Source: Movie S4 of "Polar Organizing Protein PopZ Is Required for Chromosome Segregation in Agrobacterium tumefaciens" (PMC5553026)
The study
The authors examine where PopZ is located and what it does in A. tumefaciens, a rod-shaped bacterium that grows by budding from one pole, using fluorescent fusions and a popZ deletion.

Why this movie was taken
To compare a polar histidine kinase with PopZ in the same live cells. Cells with functional PopZ carry PdhS2-GFP (green, expressed at low level from a plasmid) and mChy-PopZ (red). Fluorescence is overlaid on phase contrast (grey; cells dark). Three panels show the same field: left green, middle green plus red, right red. Wide-field time-lapse, 100x objective, on an ATGN agarose pad at room temperature; 20 frames. Frame interval and scale are not given.

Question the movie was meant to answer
Where is the kinase in the cell over time, relative to PopZ, as cells grow and divide?

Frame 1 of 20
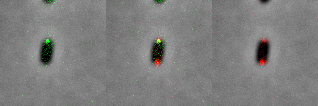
*Agrobacterium tumefaciens* does not elongate along its sidewalls like *E. coli*. It adds new envelope mainly at one pole, the growth pole, then shifts wall synthesis to midcell to divide, so each daughter inherits an old pole and a new pole made at the septum. In other work, PopZ, a polar scaffold, marks the growth pole, and its loss gives ectopic growth poles and minicells (PMC5686542) and frees a chromosome origin from the new pole (PMC9239152). PdhS2 is a sensor kinase of the PleC/DivJ family that influences the CtrA pathway, probably through DivK although a DivK-independent route is possible (PMC7003649), so its position could give the two daughters different developmental signals. The movie probes whether PdhS2-GFP stays with mChy-PopZ as poles age and new ones form.

The cell is now a short rod without visible constriction, probably early in its cycle, and it is already polarised. PdhS2 is concentrated at one pole, with only faint, grainy signal elsewhere. PopZ occupies both poles, but the larger cluster, about twice as strong, lies opposite the kinase, and only the weaker one overlaps it. PopZ enrichment alone therefore does not predict where PdhS2 accumulates. One frame cannot show which pole is older or which will grow; elongation must decide that.

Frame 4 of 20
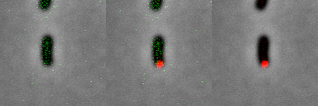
The cell is elongating and its polarity is simplifying: PopZ now forms one strong polar cluster, and PdhS2 has lost its focus. The rod lengthens by roughly a quarter without constricting, which fits early growth. PopZ strengthens at the pole that already held more of it, while its weaker opposite cluster fades. The two clusters' summed signal at the start nearly equals that of the single cluster now, so PopZ has probably been redistributed, although a saturated display makes this balance approximate. PdhS2 stays at the weaker-PopZ pole at first, then its focus disappears within one frame step, as the last PopZ there is lost. It leaves grainy signal along the body and none concentrated at the PopZ pole.

Probably the kinase was released into the membrane or degraded as the cell left its post-division state. Remaining body signal argues against complete bleaching of GFP, but a slight tilt of that pole out of focus could hide both weak clusters. Both ends move outward by similar small amounts, so elongation cannot yet be assigned to either end.

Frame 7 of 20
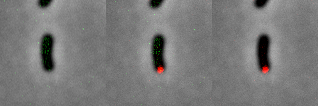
The cell keeps elongating, very probably by adding envelope at the PopZ pole. The rod lengthens by about a fifth, and nearly all of the displacement is at that end, while the opposite pole stays almost in place against a nearly stationary field. This makes the growth assignment I left open much firmer. PopZ rides the advancing tip as one compact cluster, with no second focus and no shift to midcell. It is therefore probably being held there as new wall is added, and the cell still shows no constriction.

PdhS2 has not so far followed PopZ to this tip. Its signal is at first spread along most of the body, then becomes sparser toward the growing end, where the last quarter falls to about half the cell average. New membrane may be receiving little kinase, or growth may be diluting a small pool. The overall dimming says little about kinase amount: the neighbour loses even more and the background grain falls too, so a change in exposure or display scaling is likely, with bleaching also possible. A global change would not by itself create the uneven distribution, but the sparse signal keeps that pattern tentative.

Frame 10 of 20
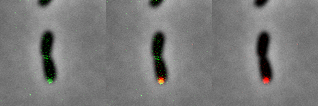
The cell has entered division, and PdhS2 has joined PopZ at the growing tip. The rod lengthens by about a third, again mostly at the PopZ end. Its middle narrows slightly at first, then the constriction deepens sharply in the last frame step. PopZ stays compact at the tip with no distinct midcell focus, so visible constriction precedes any clear relocation of PopZ here.

PdhS2 first appears more evenly along the body, then begins to collect at the PopZ pole and forms a clear focus there as the constriction deepens. A fainter band of kinase also lies at the constriction, possibly an early pool at the future new poles, although converging membranes could add to it. PopZ held this pole well before PdhS2 arrived, so it may help recruit the kinase but is not sufficient; capture probably depends on cell-cycle stage.

The kinase's arrival at this tip also weakens the idea that it is excluded from new membrane.

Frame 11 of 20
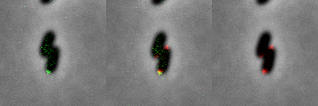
The cell has divided, and its daughters inherit PdhS2 unequally. They separate within one frame step and slide past each other, bringing their new poles side by side. The daughter that received the former growth pole keeps a compact PdhS2 focus there, while its sister has only scattered signal.

PopZ is moving from the old site to the new ones. It now marks both new poles, about twice as strongly in the PdhS2-bearing daughter. Its cluster at the former growth tip has shrunk to less than half but is still the largest of the three and still overlaps the kinase. The three clusters together hold nearly as much signal as the single tip cluster did, so PopZ probably dissolves at the old site and reassembles at the septum, although new synthesis could also contribute and the earlier cluster was bright enough to saturate. Neither new pole has a clear PdhS2 focus, which weakens my suggestion that the midcell band was an early pool for them.

The PdhS2-bearing daughter now resembles the starting cell, with kinase at one pole and PopZ at both. That cell was therefore probably newborn, with PdhS2 marking its older, former growth pole.

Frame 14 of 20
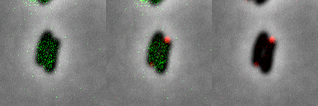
Both daughters begin a new growth cycle, and the PdhS2-bearing one resets its polarity. Each elongates mainly at its septum-derived pole: the PopZ-marked tips advance past each other while the outer ends stay nearly fixed, so simple sliding is unlikely. PopZ probably marks newly activated growth zones. In the daughter that inherited the kinase its new-pole cluster more than doubles, remaining about three times stronger than the sister's, while the old cluster empties, which fits transfer between poles.

At that daughter's former growth pole, most PopZ leaves first. PdhS2 briefly remains as a looser focus, then loses it within one frame step, while a last trace of PopZ lingers slightly longer. The kinase may therefore persist without a large PopZ cluster, but residual PopZ does not hold it, before it is released or degraded. The brighter body speckle is not good evidence of redistribution, since background grain rises too, probably from display rescaling. General bleaching would not explain a loss confined to the pole while the body signal brightens.

This repeats the first cell's early sequence, strengthening the reading that it was newborn with PdhS2 at its older pole.

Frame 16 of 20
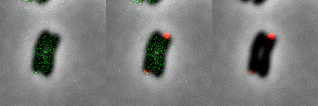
Both daughters are in their elongation phase, lengthening side by side by roughly a fifth to a quarter without constricting. In the sister that lacked the kinase focus, the outer end stays almost fixed while the PopZ-marked new pole advances, good support for tip growth. In the PdhS2-inheriting daughter, both ends move outward by similar amounts. It probably still grows at its PopZ tip while being dragged along its adhering sister, but displacement alone no longer proves that.

PopZ stays as one compact cluster on each advancing tip, still much larger in the kinase-inheriting daughter. This inequality outlasts separation, so it may reflect unequal PopZ inheritance or different timing of assembly.

PdhS2 remains scattered, with no focus at the larger PopZ cluster, so even abundant PopZ does not capture it at this stage. A few kinase specks touch the sister's PopZ tip, but they are too close to background grain to count as recruitment. If the first cycle repeats, capture should come nearer constriction.

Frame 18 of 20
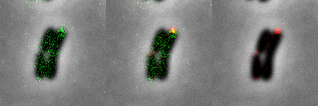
Both daughters now switch from tip growth toward division, and the one that lacked a PdhS2 focus gets there first. Each lengthens by roughly a fifth, then this sister forms a waist near its middle. Its PopZ largely leaves the growth tip as the waist appears, and a faint PopZ patch follows at the constriction, supporting relocation from tip to septum; new synthesis or bleaching could still contribute.

PdhS2 collects at the sister's tip while PopZ fades there, then weakens. A large PopZ cluster is therefore not needed to hold the kinase, nor is an inherited PdhS2 focus needed to form a new one, although this focus is only modestly above the body grain.

In the other daughter, PdhS2 abruptly joins the PopZ-marked tip before any waist is clear. This supports stage-dependent capture near the end of elongation. The sister's head start resembles the earlier division of old-pole daughters in *Caulobacter*, but in other PopZ-labelled cells recorded for this study either daughter can divide first, so it is probably not a fixed rule here.

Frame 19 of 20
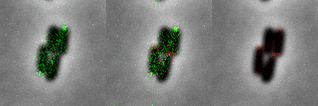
Both cells are now completing or carrying out division, and PopZ relocates to the division site while PdhS2 stays at the former growth poles. The sister that constricted first has split, and its halves are offset. The half carrying the growth pole has PopZ at its new septal pole, with only a trace at the tip.

In its partner, the large PopZ tip cluster shrinks to about a quarter within one frame step as a PopZ band appears at midcell, beside a sharp notch where the body kinks. Bleaching cannot explain the new band, so tip disassembly and septal reassembly are likely, though new synthesis may contribute. Some of the band may belong to the touching new pole of the sister's other half.

PdhS2 remains focused at both former growth poles, so it probably no longer needs a large PopZ cluster once captured. The sister's kinase focus is distinct again, so the weakening I noted was probably fluctuation. Two completed divisions, and a third under way, suggest that the growth-pole half inherits PdhS2.

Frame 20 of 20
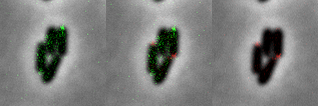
PopZ is consolidating at division-derived sites, and PdhS2 remains at the opposite end, so the two proteins finish the movie largely separated. In the cell that was constricting, the midcell PopZ band condenses into a compact cluster at the notch, and the two halves now bend more sharply there. Septation is probably finishing, though full separation is not resolved. The cluster lies on the side away from the neighbouring cell, so most of that PopZ probably belongs to this division. In the growth-pole half of the divided sister, PopZ also tightens at the new pole, while its trace at the former tip disappears.

PdhS2 stays bright at one former growth pole without detectable PopZ, strengthening the view that retention does not need a large PopZ cluster. The sister's kinase focus is weaker and looser, perhaps beginning post-division release, but its earlier fluctuation urges caution.

Across the movie, PdhS2 repeatedly joins the PopZ-marked tip only late in elongation, then remains as PopZ moves to the septum; some overlap with residual PopZ lasts into the newborn stage.

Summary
*A. tumefaciens* renews its polarity each cell cycle, growing from one pole and then making new poles at the septum. In frame 1 the probably newborn cell holds PdhS2 at one pole and PopZ at both. By frame 4 the PdhS2 focus is lost and PopZ forms one strong cluster at the opposite pole, which advances through frames 7-10. Near frame 10 PdhS2 collects at this growing tip as the constriction deepens. By frame 11 the cell has divided: PopZ marks both new poles, while PdhS2, with the remaining PopZ, stays at the former growth pole of one daughter. That focus disappears by frame 14, and both daughters grow mainly from their PopZ-marked new poles. By frame 18 PdhS2 has gathered at both tips, weakly in one, and by frames 19-20 PopZ has shifted to the division sites. PopZ probably disassembles at the tip and reassembles at the septum: total cluster signal changes little across the first division, although new synthesis could contribute. Only frame numbers are available, so real durations are unknown.

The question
The movie answers this partly. The tagged kinase is very probably PdhS2: a labelled companion movie shows PdhS1 and DivJ staying at the old pole, unlike this one, and other work describes PdhS2 as dynamic at the new pole (PMC7003649). It is mostly scattered during early elongation, without a focus at the PopZ pole (frames 4, 7, 14, 16). It joins PopZ at the growth pole late in elongation (frames 10, 18), then remains there as PopZ moves to the septum, so the growth-pole half inherits it (frames 11, 19, 20). Overlap is therefore brief and stage-dependent, running from late elongation until the last PopZ leaves the tip. The pattern recurs across three divisions, the last not fully resolved, but all come from one lineage with faint, grainy GFP. This movie cannot show whether PopZ is required to recruit PdhS2. A companion movie of branched cells, probably PdhS2-GFP without PopZ though unlabelled, shows a focus forming at a growing tip as the cell constricts, which would argue that PopZ is not essential for capture.

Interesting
1. PdhS2 remains at former growth poles after PopZ becomes undetectable (frame 20). Another anchor may hold it, and may also capture it if the companion movie is correctly identified. I am fairly confident of the pattern, not the mechanism. Depleting PopZ before or after capture would separate these roles.

2. The PdhS2 focus vanishes abruptly as a newborn cell begins growing (frames 1-4 and 11-14). This could be release or degradation, perhaps ending a developmental signal. In the probable PopZ-less companion, a half that does not grow visibly keeps its focus throughout, consistent with loss being tied to renewed growth. Confidence is moderate, since focus and low expression limit detection. Photoconvertible PdhS2, Z-stacks and protein levels in synchronised cells would distinguish release from degradation.

3. The growth-pole daughter assembles more PopZ at its new pole (frames 11-16), yet the old-pole daughter, with less PopZ and no inherited PdhS2 focus, constricts first (frames 16-18). The order is not fixed: in companion movies of PopZ-labelled cells, sometimes the growth-pole daughter divides first. Kinase inheritance or PopZ amount setting the timing is therefore only a weak possibility. Many lineages should be timed in wild-type cells and *pdhS2* mutants, with untagged controls for fusion effects.

